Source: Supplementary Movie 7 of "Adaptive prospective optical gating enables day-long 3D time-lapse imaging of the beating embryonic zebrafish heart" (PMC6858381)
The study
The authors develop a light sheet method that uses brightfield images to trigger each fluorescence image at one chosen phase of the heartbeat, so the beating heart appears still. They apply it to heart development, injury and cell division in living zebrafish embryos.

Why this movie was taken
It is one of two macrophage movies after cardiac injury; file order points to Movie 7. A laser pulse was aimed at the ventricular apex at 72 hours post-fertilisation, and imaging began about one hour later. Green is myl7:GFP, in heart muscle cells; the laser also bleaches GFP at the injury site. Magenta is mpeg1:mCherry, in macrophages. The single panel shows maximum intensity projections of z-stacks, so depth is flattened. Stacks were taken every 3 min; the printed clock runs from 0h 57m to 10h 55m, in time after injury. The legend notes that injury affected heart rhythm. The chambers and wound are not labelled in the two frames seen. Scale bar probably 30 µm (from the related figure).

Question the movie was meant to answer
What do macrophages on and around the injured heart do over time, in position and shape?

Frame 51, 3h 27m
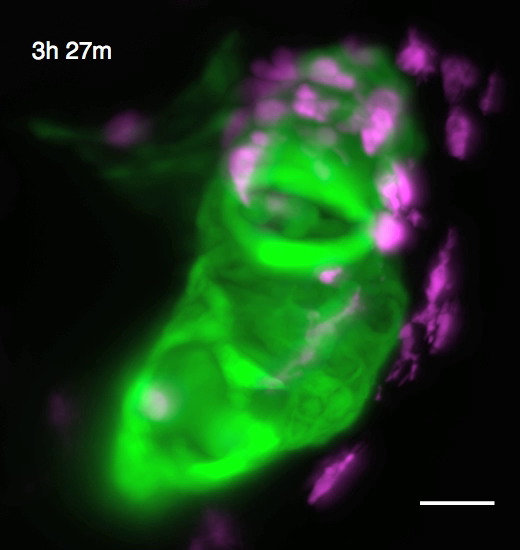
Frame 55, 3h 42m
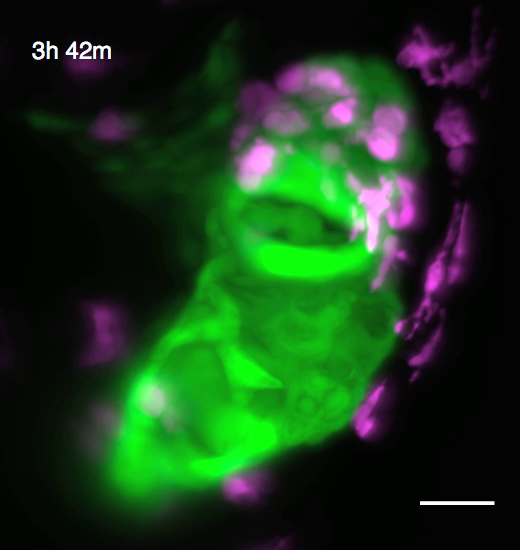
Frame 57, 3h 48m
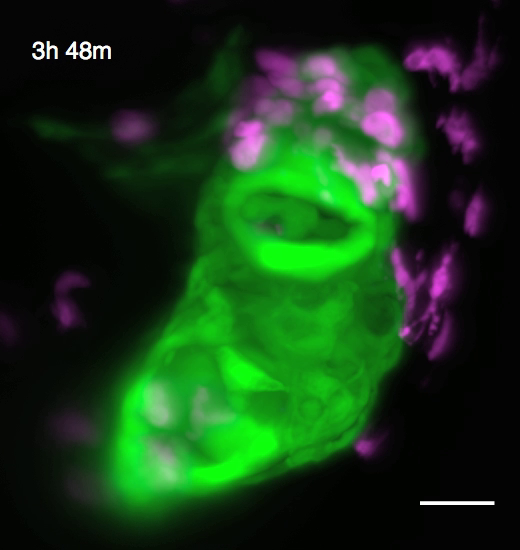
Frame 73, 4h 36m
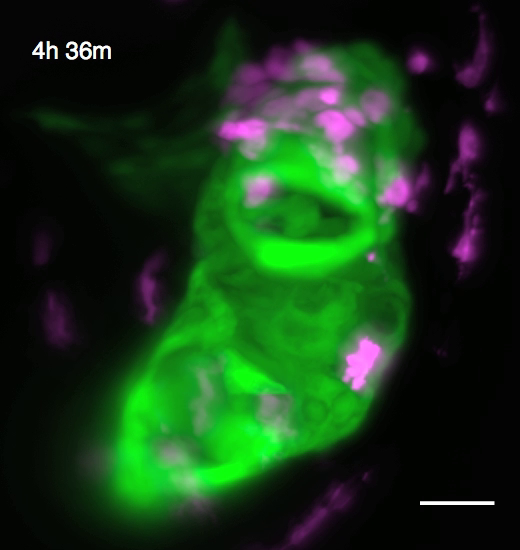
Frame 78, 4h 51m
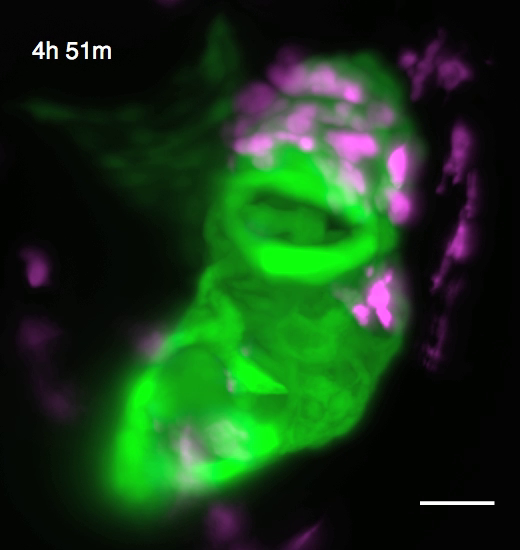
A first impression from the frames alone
The upper lobe's smooth outer muscle edge becomes scalloped with rounded bulges. At 0h 57m this margin is nearly smooth. Small bulges appear by roughly 3h 27m to 4h 21m, and from about 7h 30m the GFP-positive edge shows several rounded, cell-sized bumps that persist to the end. The notes do not mention this. Cardiomyocytes could be rounding up, losing tension beside the wound, starting to extrude, or bulging during ventricular growth. Cardiomyocyte rounding and extrusion under altered adhesion or load are known elsewhere; that this is the process here is inference. A slow change in recorded beat phase could also crumple the wall.

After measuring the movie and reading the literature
One injured heart's edge grows cell-sized bumps
In one of three laser-injured zebrafish hearts examined, the outer muscle edge of the dim upper lobe went from gently wavy to clearly bumpy over ten hours, for a reason the movie cannot settle.

This is a real change in one heart out of three injured hearts examined; its cause is untested. The tests that would decide it (sham hearts, other beat phases, membrane and nuclear labels, the original stacks) cannot be run on this material.

The outer edge of the upper lobe starts gently wavy, with one low bump on the right already there, and by about 7.5 h carries a row of rounded shoulders and knobs that persist. So the first reader was right about the direction, not about a smooth start. The early bump itself grows modestly, from about 1.2 to 1.5 µm; added bumps make much of the difference.

On margin free of macrophages, departure from a smoothed outline rises from about 0.48 to 0.73-0.94 µm at five of five thresholds. The deepest notch goes from about 1.8 to 4.2 µm, with no such rise in the lower chamber. The late bumps are green with almost no red, hence heart muscle and not macrophages, and blur does not undo them. Some measures disagree: the concave fraction hardly changes, summed notch depth levels off after 5-6 h, and whole-margin roughness after red subtraction does not rise, partly because early macrophages dent that contour.

What the bumps are is open. By eye they are the size of one or a few cells. One reading is muscle cells rounding outward in a slack, shrinking wall; the authors define injury by weaker contraction and a smaller apex. An equally likely reading is slow change of beat phase or viewing angle: the ring's opening changes shape, the lobe moves, and arrhythmia after injury reduces gating precision. Most brief displaced frames leave roughness near its neighbours, frames 4 and 182 less so, and they sample only small displacements.

The change does not repeat. Movie 6's arc becomes smoother and Movie 8's tip stays smooth apart from its wound gap and slight late shoulders. Views and wounds differ, but this lowers any claim that injury causes it. No role for macrophages was tested.

The source text, Figure 4 and supplement passages I read do not mention it. The nearest paper, PMC9616726, describes budding into the lesion and dead cells squeezed outward; mutants show outward extrusion. What would be new is only slow, lasting outward domes after injury, seen once.

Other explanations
1) Slow change of recorded beat phase, or rotation/growth bringing a lumpier face into the silhouette (about 40%). FOR: the bright ring's opening changes shape, the lobe top moves about 20 px, the paper reports arrhythmia limiting gating, no repeat in other views. AGAINST: growth is gradual and most brief displaced frames do not change roughness much; these sample only small displacements and an unknown phase range. Not excluded. 2) Early outward cardiomyocyte extrusion (about 10%). FOR: known in zebrafish mutants. AGAINST: no detached cell seen by eye in ten hours; in klf2 mutants an extruding cell returned to the wall when contraction was stopped, which fits poorly with a weakly contracting lobe. 3) Regenerative budding at the wound border (about 7%). FOR: reported after laser injury. AGAINST: that budding enters the lesion and bridges it; these domes face outward. 4) Macrophages, focus, threshold or display (about 3%): masked-margin, red-channel and blur tests speak against this, though early macrophages disturb whole-margin measures.

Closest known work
NEAREST: PMC9616726 (opened, passages): gated imaging of laser-injured larval myl7:GFP hearts; GFP+ myocardial budding at opposite lesion borders that bridges the wound, and necrotic cells, cleared within 0-2 h, squeezed into the pericardial cavity. Same: injury type, label, time scale, muscle-edge shape change. Left as new: only slow, persistent domes on the outward face, in one heart, cause unknown. PMC8601713 (opened, passages): cardiomyocytes protrude into and bridge the wound. PMC6329608 (opened, passages): outward extrusion in klf2 mutants from about 82 hpf, contraction dependent; mutants, not injury. PMC11234374 (opened, passages): llgl1 mutants, with a few extruding cells in wild types near the apex, so a few outward cells can occur without injury. PMC8216718 (opened, passages): snai1b mutants. PMC3819623 (opened, passages): earlier ventricular laser injury; no edge bumps found in the passages read. Others were seen only as search results.

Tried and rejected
Subtracting 0.32 x red before contouring: dents the early margin where macrophages sit; whole-margin rise then vanishes or reverses, while macrophage-free margin still rises. Concave fraction: no lasting trend. Left margin as control: merges with dim strands. Movie 8 mid-movie notch depths: contour enters the wound gap. Per-bump tracks before about frame 70: swap bumps. Macrophage and focus explanations: not supported. The chamber name of the upper lobe was not established; ventricular apex is inference from Figure 4 and the early dark patch.

